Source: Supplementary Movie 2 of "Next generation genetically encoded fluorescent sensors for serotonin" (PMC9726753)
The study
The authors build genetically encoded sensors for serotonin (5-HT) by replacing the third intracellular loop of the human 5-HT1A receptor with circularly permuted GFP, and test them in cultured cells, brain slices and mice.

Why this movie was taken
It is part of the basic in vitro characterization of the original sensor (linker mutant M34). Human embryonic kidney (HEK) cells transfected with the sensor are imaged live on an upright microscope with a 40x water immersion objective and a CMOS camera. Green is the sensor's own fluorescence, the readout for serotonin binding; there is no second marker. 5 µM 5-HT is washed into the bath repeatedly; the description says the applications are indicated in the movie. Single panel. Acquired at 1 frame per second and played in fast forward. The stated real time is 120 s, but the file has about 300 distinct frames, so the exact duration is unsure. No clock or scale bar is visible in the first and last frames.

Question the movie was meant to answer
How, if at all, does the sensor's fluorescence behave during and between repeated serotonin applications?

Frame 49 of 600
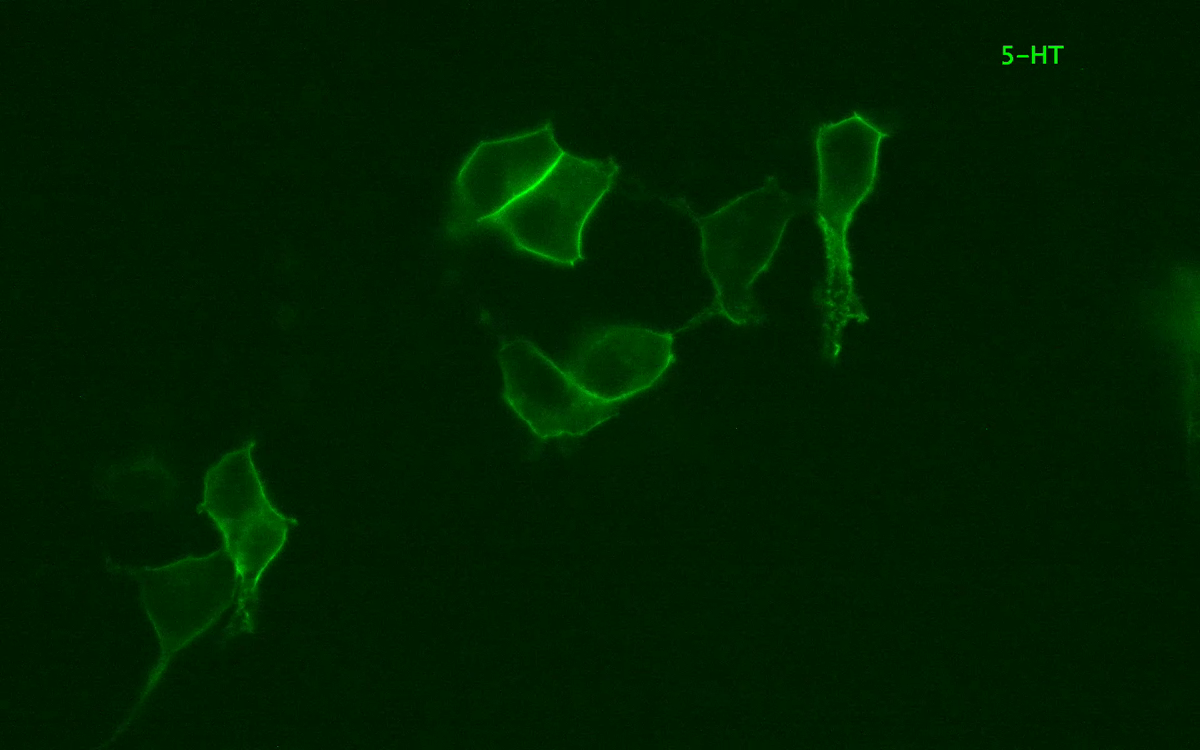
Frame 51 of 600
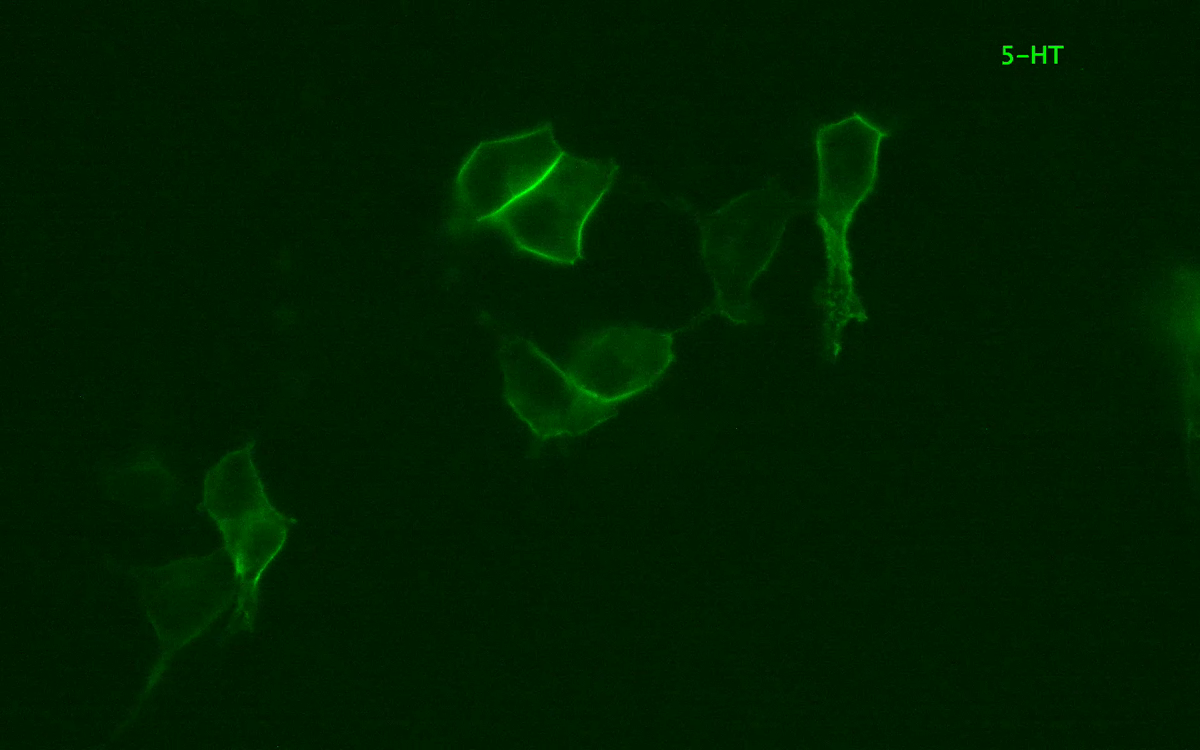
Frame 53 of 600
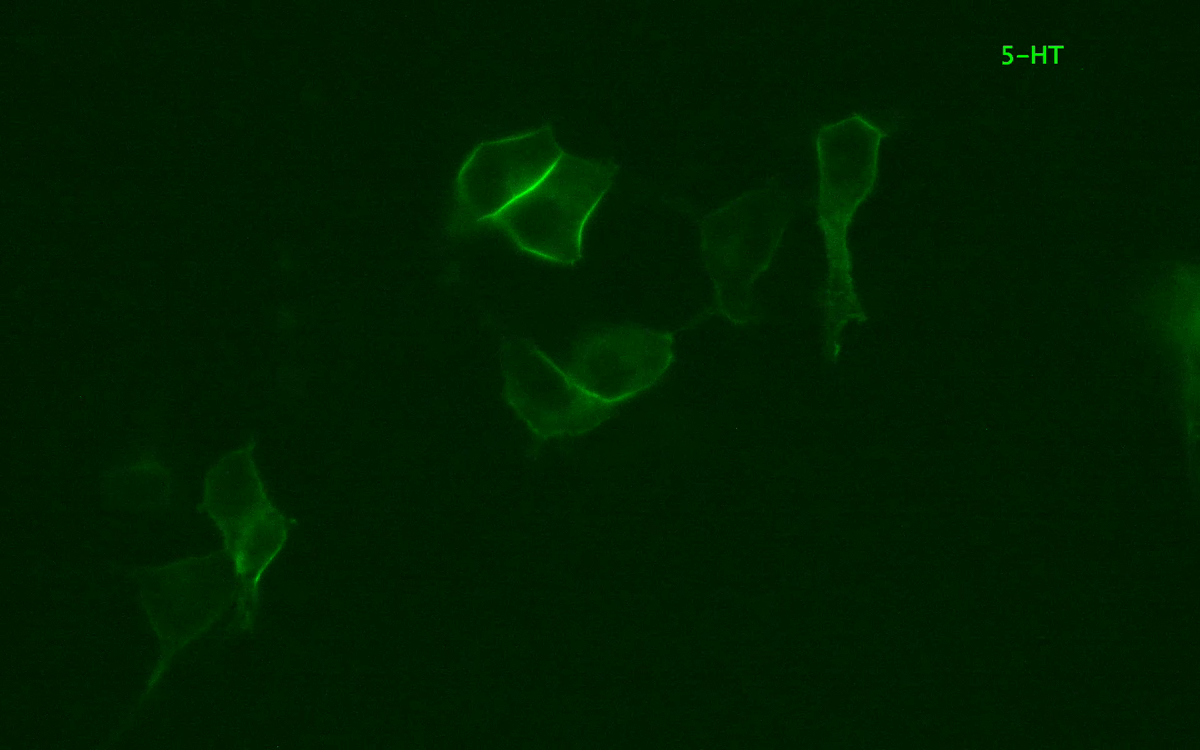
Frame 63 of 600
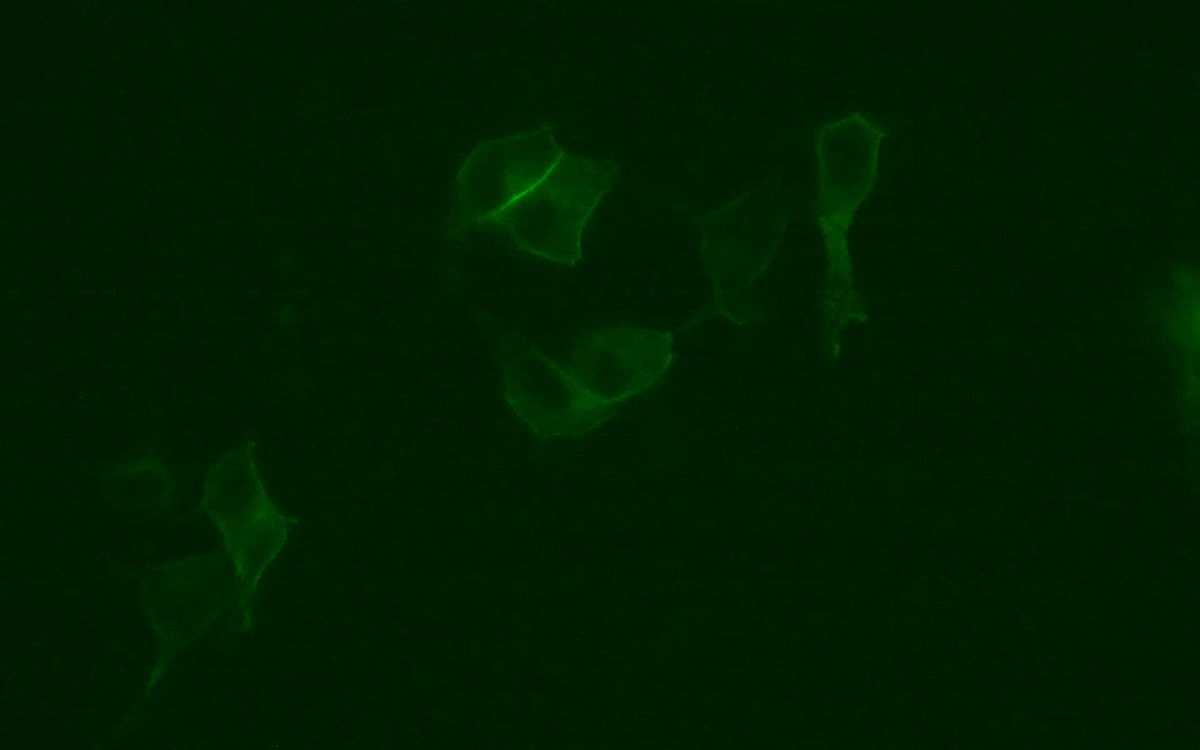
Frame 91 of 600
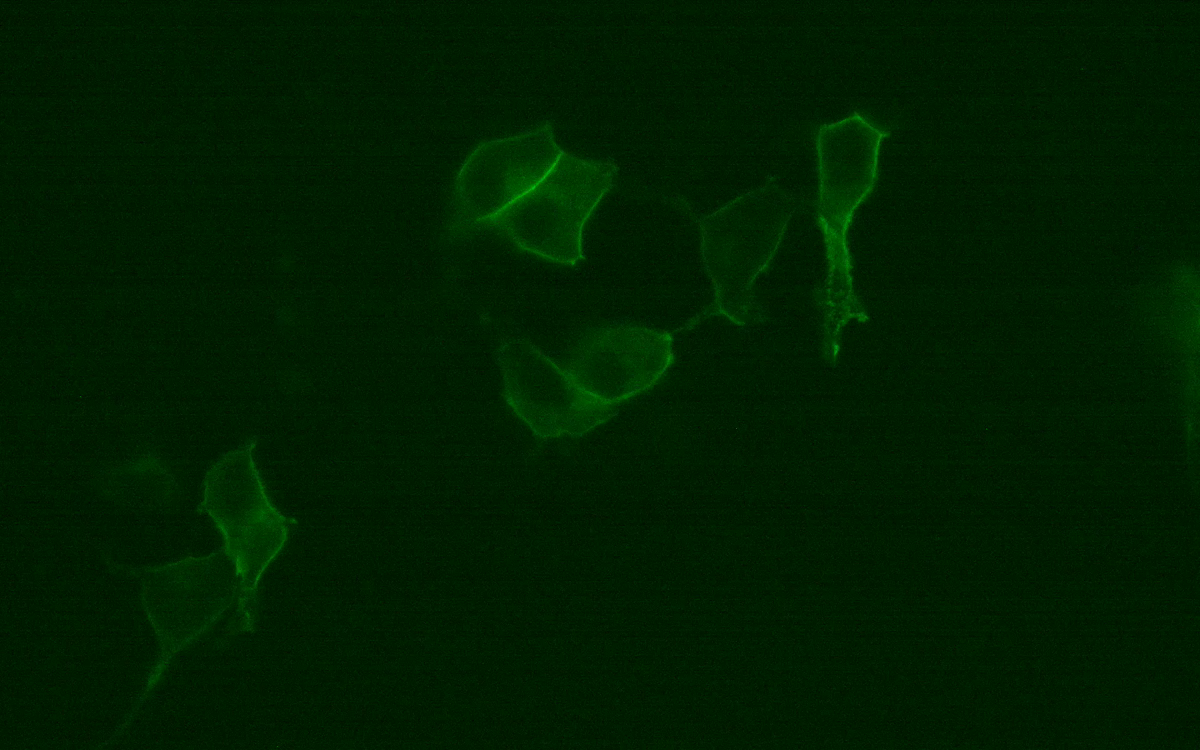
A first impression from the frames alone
The cell-cell junction dims late and slowly and recovers late in every serotonin round. Seen: free edges are mostly dim by frames 51-53, 171, 291 and 411-417 while the upper pair's junction is still bright. It is also behind in recovery at frames 229, 363 and 461. After round one it is below the display limit, so clipping does not explain the later rounds, and the dimmer border of the lower pair also lags its free edges. Inference: free diffusion into a short cleft should be fast, so dense receptors on two facing membranes may buffer serotonin. If the cleft is about 20 nm wide (an assumption), 5 µM fills it with only about 60 molecules per square micrometre, which dense receptors could easily exceed. Capture would delay the onset and rebinding would delay washout. If so, the sensor distorts the kinetics it reports at cell contacts, which could matter in tight tissue. A simpler contributor is that the whole upper pair runs a few frames late.

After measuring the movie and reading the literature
Serotonin signal arrives late between touching cells
At the best-seen contact between two sensor-carrying cells, darkening by serotonin moved in from both ends and reached the middle about 11 seconds after the response began, in all four rounds, probably (not proven) because the sensor soaks up serotonin in the narrow gap.

The decisive tests of cause, one contact at several doses or with an antagonist in the wash, cannot be run on these files. What follows separates what is seen from what is inferred.

Seen: HEK cells carrying the sensor sDarken darken when serotonin is washed in. At the border between the two bright upper cells, half-darkening reaches the middle at about 11 s in 4 of 4 rounds, against about 3 s at one end of the same right-hand cell's outer edge. The kymograph is a tent: ends first, middle last, nearly identical each round. The lower border lags its own cells' free edges by less. Gamma, clipping and stray light do not account for this. Recovery at the upper centre is also later than at that edge end, but only in 3 of 4 rounds later than at the middle of the edge.

A correction to the first reader: 4 of 5 outer edges of the upper pair lag too, as much as the lower border. They may touch unlabelled cells or a narrow space; I could not tell. Contact is therefore where the lag is largest, not the only place it occurs.

Other movies: with high-affinity H-sDarken, 6 of 8 contacts darken later than every free edge measured; with low-affinity L-sDarken at high dose, 1 of 9 does, a dim one, by half a second; with sDarken at 800 nM, 1 of 2, by only 1-2 s. The last weighs against simple dose scaling. In Movie 7 the late phase overlaps between contacts and free edges, and some bright pixels in Movies 1, 6 and 7 are clipped.

Inferred: serotonin without binding should cross such a gap in well under a second (model), and a merely narrow gap should delay the low-affinity variant as well. Sites that fill slowly at low dose and are swamped at high dose fit better, and the sensor itself is the obvious candidate. A cleft model tuned to the onset also gives about the right half-recovery and the incomplete first recovery, if serotonin peaks at 1-2 uM; it fails at the nominal 5 uM and predicts an earlier second onset that is not clear in the data. Affinity and dose change together and cells differ between movies, so another saturable site or a sink is not excluded. I put sensor buffering at about 70%.

The paper averages this recording over cells (Fig. 1d) and warns of buffering in general. The principle was modelled for glutamate sensors (PMC7255799). This is a visible new case of a known effect.

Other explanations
1. Slow access to a narrow gap without binding, about 8%. For: front from the ends; 4 outer edges lag too. Against: L-sDarken junctions are on time (8 of 9), though that variant needs a larger fraction of the bath dose to respond; no lag in the receptor-free model. The L data come from other cells.
2. Another saturable binder or an uptake sink in the gap, about 13%. For: adding a sink can match recovery too; high doses in the L movies would swamp it, so they do not exclude it. Against: none direct.
3. Uneven bath delivery, about 5%. For: the right-hand cell's time varies 2.0-4.6 between rounds, and the upper pair as a whole runs late. Against: a symmetric, repeatable 8-9 s difference within one contact.
4. Clipping, gamma or stray light, about 4%. Against for the main movie: checks. Not fully excluded for bright junctions in Movies 6 and 7.
5. High sensor density rather than contact: part of the main mechanism. For: bright free edge in Movie 6 late (70.7). Against as sole cause: Movie 7 dim J5 late (63.4), bright free F6 on time (59.7).

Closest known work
Nearest opened: PMC7255799 (eLife 2020; passages). Same: an expressed indicator is a stationary buffer that slows transmitter, more so at higher expression. Differs: simulations of synaptic glutamate and astrocyte transporter currents; it finds that lower-affinity variants still distort. Left as new: an imaged serotonin front along a cell contact, 1 junction over 4 rounds, and its absence in L-sDarken movies.
Source PMC9726753 (opened): warns of buffering; no data found.
Abstract only, not opened: PMC6406023 (rebinding at GPCRs), PMC3093673 (diffusion-reaction model of a synaptic junction), PMC9187629 (dopamine sniffer cells).
Eight searches, titles and abstracts only, found no report of a sensor responding late along a cell contact.

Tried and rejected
Clipping and gamma and flank subtraction did not remove the lag in the main movie. Brightness alone is weak. Automatic ridges with clipped pixels removed have a wider t50 spread in H-sDarken (5-95%: 56.7-65.4, 59.3-73.7) than in sDarken 800 nM (41.7-44.2) or L-sDarken (46.5-50.1, 41.8-43.9), but wash-in is also slower in the H movies, so this is not independent proof. Label detection failed; onset was taken from the traces. The search for unlabelled neighbours was inconclusive. A buffer at the nominal 5 uM does not fit. Not run: kymographs in the other movies, model fits with varied geometry, end-to-centre lag against junction length.

